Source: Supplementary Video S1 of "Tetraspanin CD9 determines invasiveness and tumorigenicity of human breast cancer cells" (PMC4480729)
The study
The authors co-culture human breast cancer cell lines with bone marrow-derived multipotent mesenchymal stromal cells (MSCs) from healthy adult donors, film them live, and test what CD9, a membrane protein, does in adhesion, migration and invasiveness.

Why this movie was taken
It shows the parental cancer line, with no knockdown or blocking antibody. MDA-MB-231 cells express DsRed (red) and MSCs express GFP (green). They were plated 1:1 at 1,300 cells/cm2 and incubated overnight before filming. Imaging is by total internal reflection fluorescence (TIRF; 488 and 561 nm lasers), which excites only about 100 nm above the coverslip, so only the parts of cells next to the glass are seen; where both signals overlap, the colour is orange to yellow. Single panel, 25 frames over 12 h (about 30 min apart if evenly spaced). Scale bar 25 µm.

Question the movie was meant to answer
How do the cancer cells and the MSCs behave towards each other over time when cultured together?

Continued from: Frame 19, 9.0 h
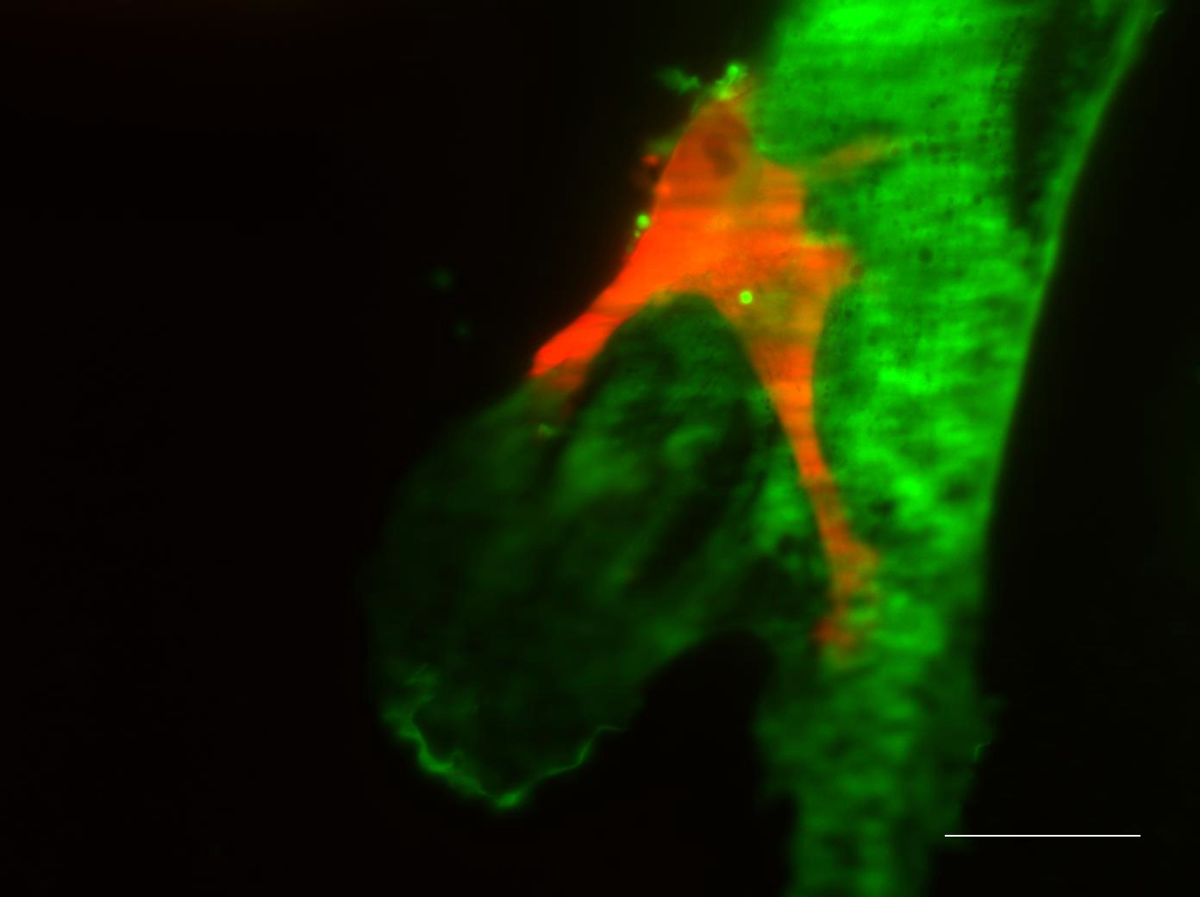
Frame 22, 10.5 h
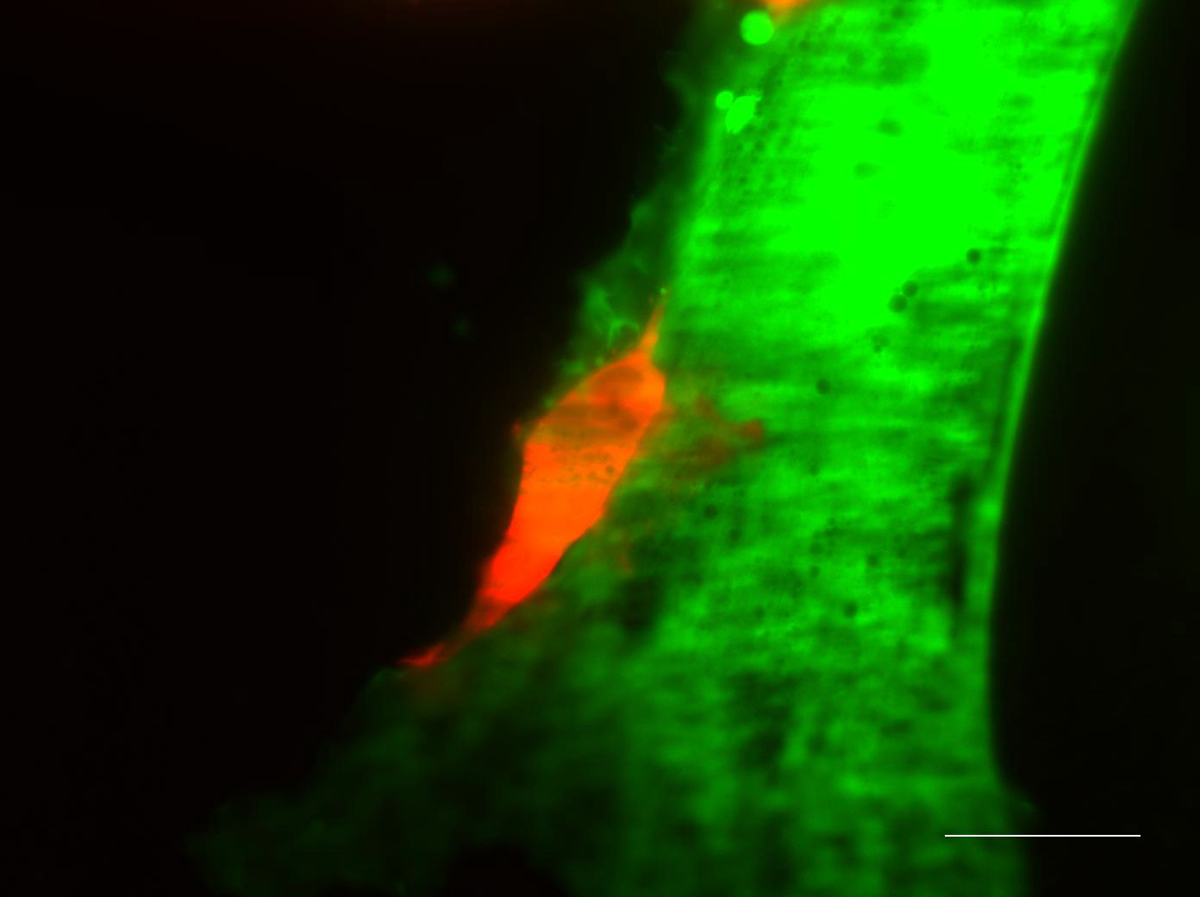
The cancer cell reverses polarity and glides out along the MSC's edge. At 9.5 h it still explores, stretching one process along the margin and a fresh side branch into the MSC's footprint while the process along the MSC's long axis shortens. By 10.0 h both inner processes are faint remnants, and the cell is a spindle led by the margin process that had been pulling back. That front advances about 40 µm overall. The nucleus, marked by its dark nucleolus-like spot, shifts only about 8 µm up to 10.0 h, then roughly 25 µm in half an hour as the rear thins, consistent with actomyosin contraction after late adhesion release. The MSC margin may act as a guide.

The MSC regains bright GFP footprint where the cancer cell withdrew, so displacement was reversible. Its cleft largely fills, and a thin veil spreads along the margin behind the departing cell. The round GFP body fades from the cancer footprint by 10.0 h, giving no support for lasting uptake. GFP-channel signal relative to DsRed, in parts of the cell well clear of the MSC, is no higher than before contact, so there is no sign of bulk cytoplasmic mixing.

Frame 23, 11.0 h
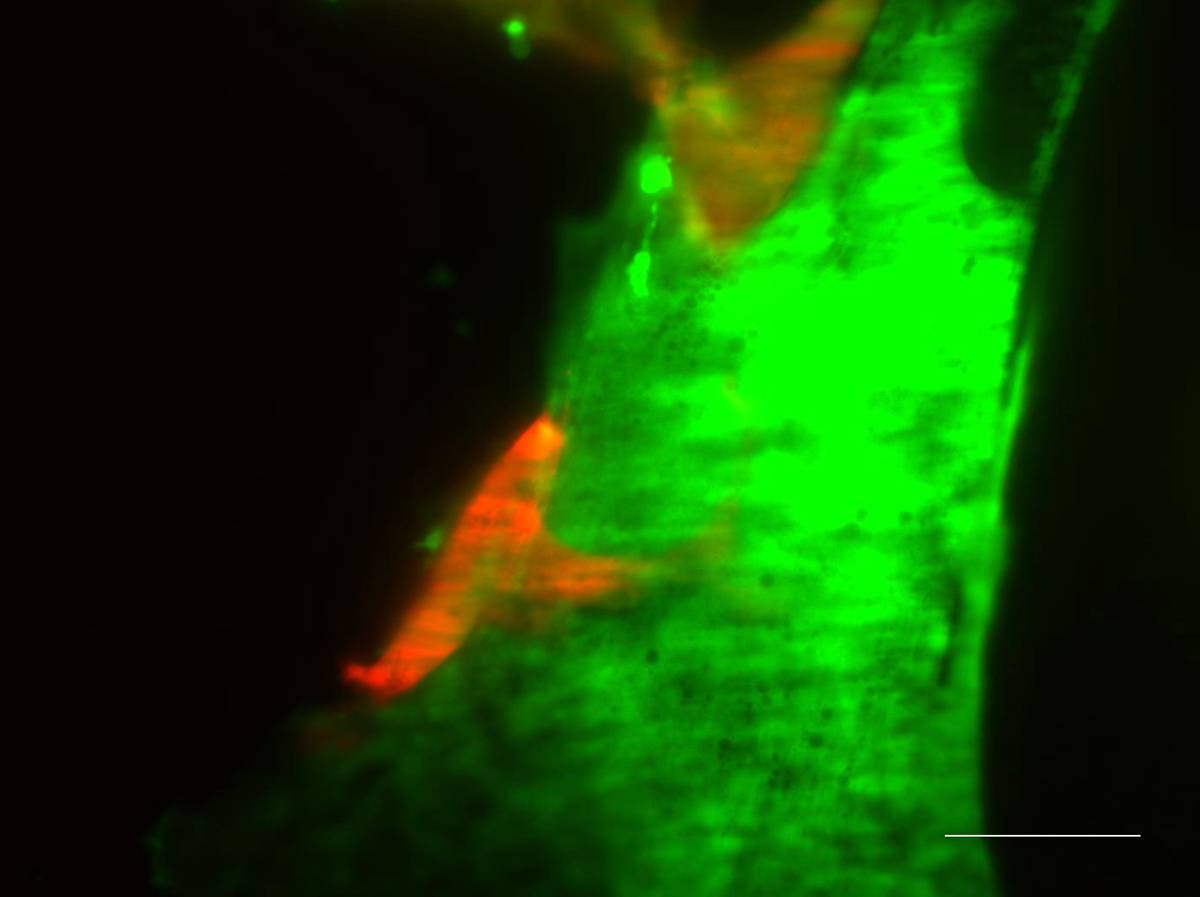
A second cancer cell now drives into the MSC from the opposite end while the first keeps gliding outward. Only a sliver of DsRed marked the edge of view at 10.5 h; by 11.0 h a wedge reaches about 30 µm into the MSC's footprint. Its dim, mixed signal could mean that it lies under or over a thin MSC layer, though bleed-through is possible. It may be the cell that left earlier or a sister of the first, but identity is unclear.

Beside it the MSC trunk narrows sharply at the glass. A rounded gap opens on its far flank, leaving a thin outer strand, which suggests peeling under tension; whether the newcomer causes this is uncertain.

The first cancer cell's rear advances about 20 µm but its front only about 7 µm, so the cell shortens. It also regains a strong side process inside the MSC footprint, from whose tip a thin DsRed thread curves about 20 µm deeper, so the 10.5 h retreat was incomplete. The MSC fills the vacated margin, replacing the ragged veil. GFP-bright bodies shift about 20 µm along it, joined by a beaded thread, perhaps carried on the cell surface.

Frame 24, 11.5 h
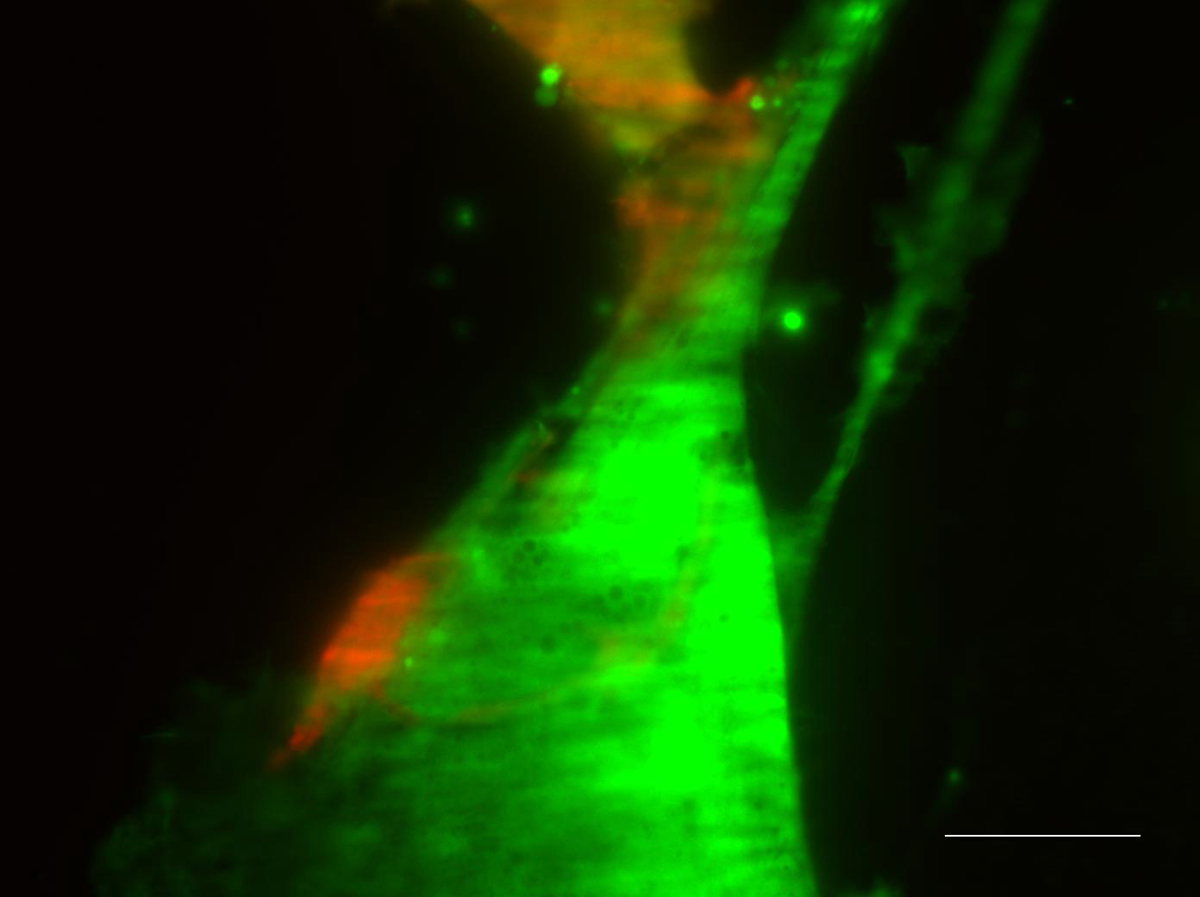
The MSC releases most of its far flank, the fastest retraction of this stretch of the movie. That edge retreats about 20-30 µm and the trunk beside the second cancer cell narrows from nearly 60 to about 15 µm. The gap I described as peeling deepens by about 40 µm, isolating the outer strand as a long arm with ragged veils, which could also belong to another MSC. Actomyosin tension outpacing failing adhesions is the likely cause. The MSC's thin lamella meanwhile advances several micrometres toward the first cancer cell's side, so the flank probably acts as a rear.

The second cancer cell's mixed signal extends 15-20 µm farther along the narrowed trunk; whether it pulls or follows is unclear.

The first cancer cell glides on, front about 14 µm, rear about 20 µm. Its strong side process thins until, with the curved thread already at its tip, it forms one DsRed thread about 50 µm long as MSC footprint refills the space. The far end moves less than 10 µm while the cell leaves, so it is probably a retraction fibre drawn out from a held tip. The beaded GFP thread is gone; transfer remains unproven.

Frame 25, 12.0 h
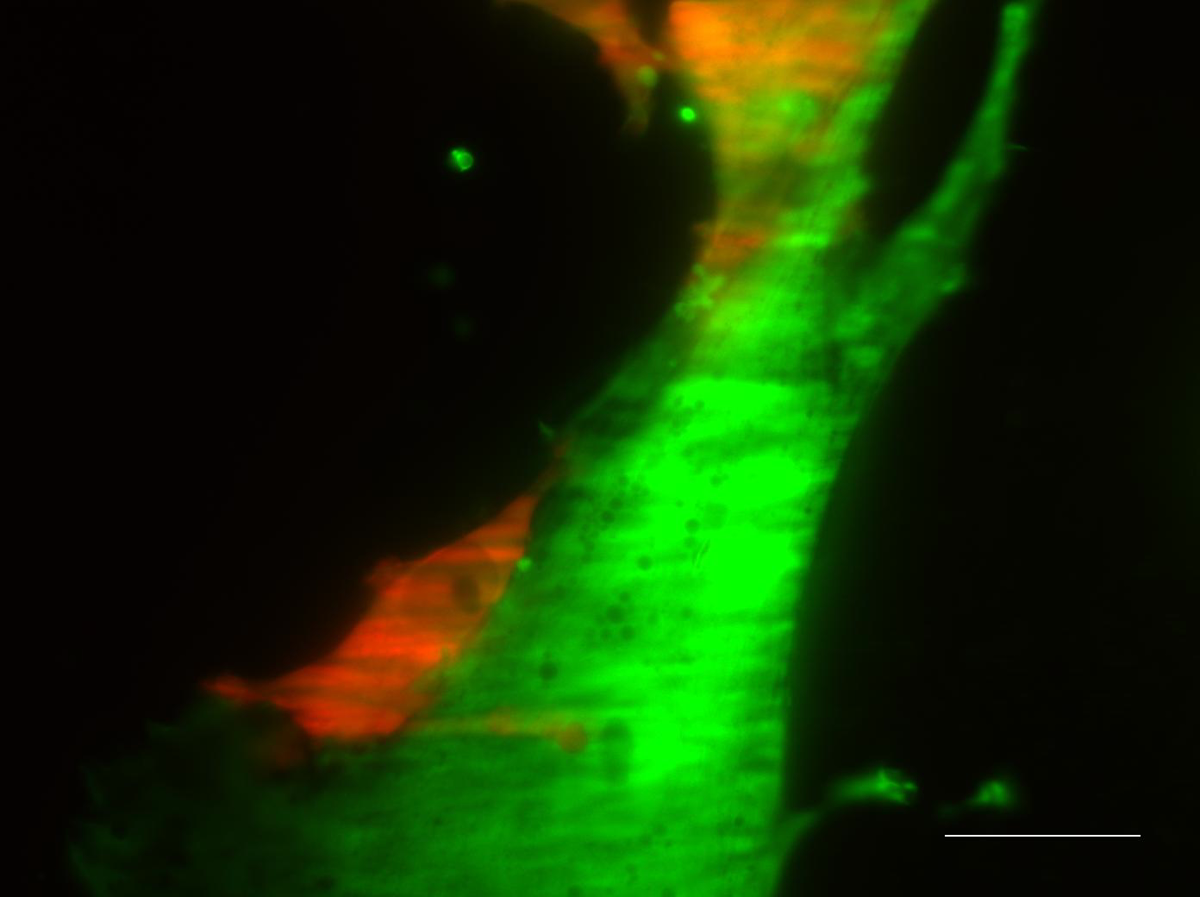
The MSC reverses the flank retraction I took for rear release. The cleft closes upward by about 30 µm, and the outer arm rejoins the trunk, so adhesions there re-formed or the arm swung back under tension. A separate MSC sealing against this one remains possible. Lower on the same flank, a strand and a detached fragment are probably retraction remnants.

The first cancer cell stops gliding and re-spreads beside the MSC, roughly doubling its footprint as its front pushes on and its rear extends back along the margin. The curved thread is replaced by a straight, knob-ended process about 20 µm into the MSC footprint, either a tightened fibre or a new protrusion.

The second cancer cell shifts about 15 µm inward, overlapping most of the trunk's width, but its tip does not advance.

Over 12 h, these cells repeatedly invade, follow and leave the MSC margin without lasting repulsion, fusion or proven transfer.

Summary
Breast cancer cells and MSCs share one substrate, each crawling by protrusion, adhesion and, probably, actomyosin contraction; TIRF shows mainly their footprints near the glass. The first cancer cell begins about 10 µm from the MSCs, elongates, and enters their footprint by 2.0-3.0 h. The brighter MSC withdraws by 4.5 h, leaving a strand that is gone by 5.0 h. The other MSC advances, reverses and spreads past the cancer cell, which lifts off the glass around 5.0-6.0 h. It re-spreads within the MSC area by 6.5-7.5 h, then leaves along the margin from 10.0 h. A second cancer cell enters at 11.0 h, while the MSC flank retracts at 11.5 h and partly recovers by 12.0 h. Streaks inside the cells keep nearly one direction in both cell types, whatever the cell axis, and again in the knockdown film, so they most likely come from the laser illumination (a known TIRF artefact, PMC4550233) and say nothing about actin.

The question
The movie answers partly. The cancer cells and MSCs approach, overlap and slide along each other, and contact produces neither lasting repulsion nor lasting attachment. Entry into the MSC footprint shows at 3.0 and 7.5 h, travel along the margin at 10.0-11.0 h, and renewed spreading beside the MSC, with a second cell overlapping it, at 12.0 h. Contact lasts hours, but its form keeps changing. Classic contact inhibition of locomotion, in which a collision stops migration toward the other cell (PMC4761371), is not evident. Active attraction is unproven, because few cells are visible and none is filmed alone. Footprints cannot settle which cell lies on top. Fusion is not seen: GFP-channel signal per DsRed, in parts of the first cell well clear of the MSC, is no higher at 8-12 h (about 0.3-0.5) than at 0-2 h (0.5-0.7). MDA-MB-231 cells can fuse with MSCs, but rarely (PMC5795285). In the companion knockdown film the cancer cells stay as a spreading, cohesive group with little overlap with the MSCs, but it is one, more crowded field, so the difference cannot be assigned to CD9.

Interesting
First, the cancer footprint replaces MSC footprint reversibly (7.0-9.0 h, refilling by 10.0-11.0 h). The cancer cell may wedge underneath, or the MSC may simply retract. I am moderately confident of displacement, less of wedging. It follows a phase off the glass, after which the DsRed footprint is larger and two-lobed at 7.5 h, so a division is possible; a cell in the knockdown film rounds up and becomes two within about 1-1.5 h. Confocal z-stacks with membrane, nuclear and adhesion markers would distinguish these.

Second, the cancer cell swaps front and rear at 10.0 h and follows the MSC edge, drawing out a DsRed thread about 50 µm long by 11.5 h. The reversal is clear; guidance by matrix, membrane or confinement is a guess. Tracking many cells beside MSCs, beside inert edges and alone, with N-cadherin or integrin blocked, would test it.

Third, GFP-bright bodies appear on or beside the cancer cell (one at 2.0-2.5 h, many from 4.5 to 11.0 h), including round ones and a beaded thread. They could be retraction debris, migrasomes, which form on retraction fibres and can be taken up by neighbours (PMC9023195), or other cargo. Association is clear, uptake weakly supported here, although a companion film of actin-labelled MSCs is captioned as showing transfer. GFP-channel signal in the cancer cell before visible contact, and at similar strength in knockdown cells far from any MSC, demands single-label controls, followed by membrane-labelled MSCs, three-dimensional imaging and sorting of DsRed cells.

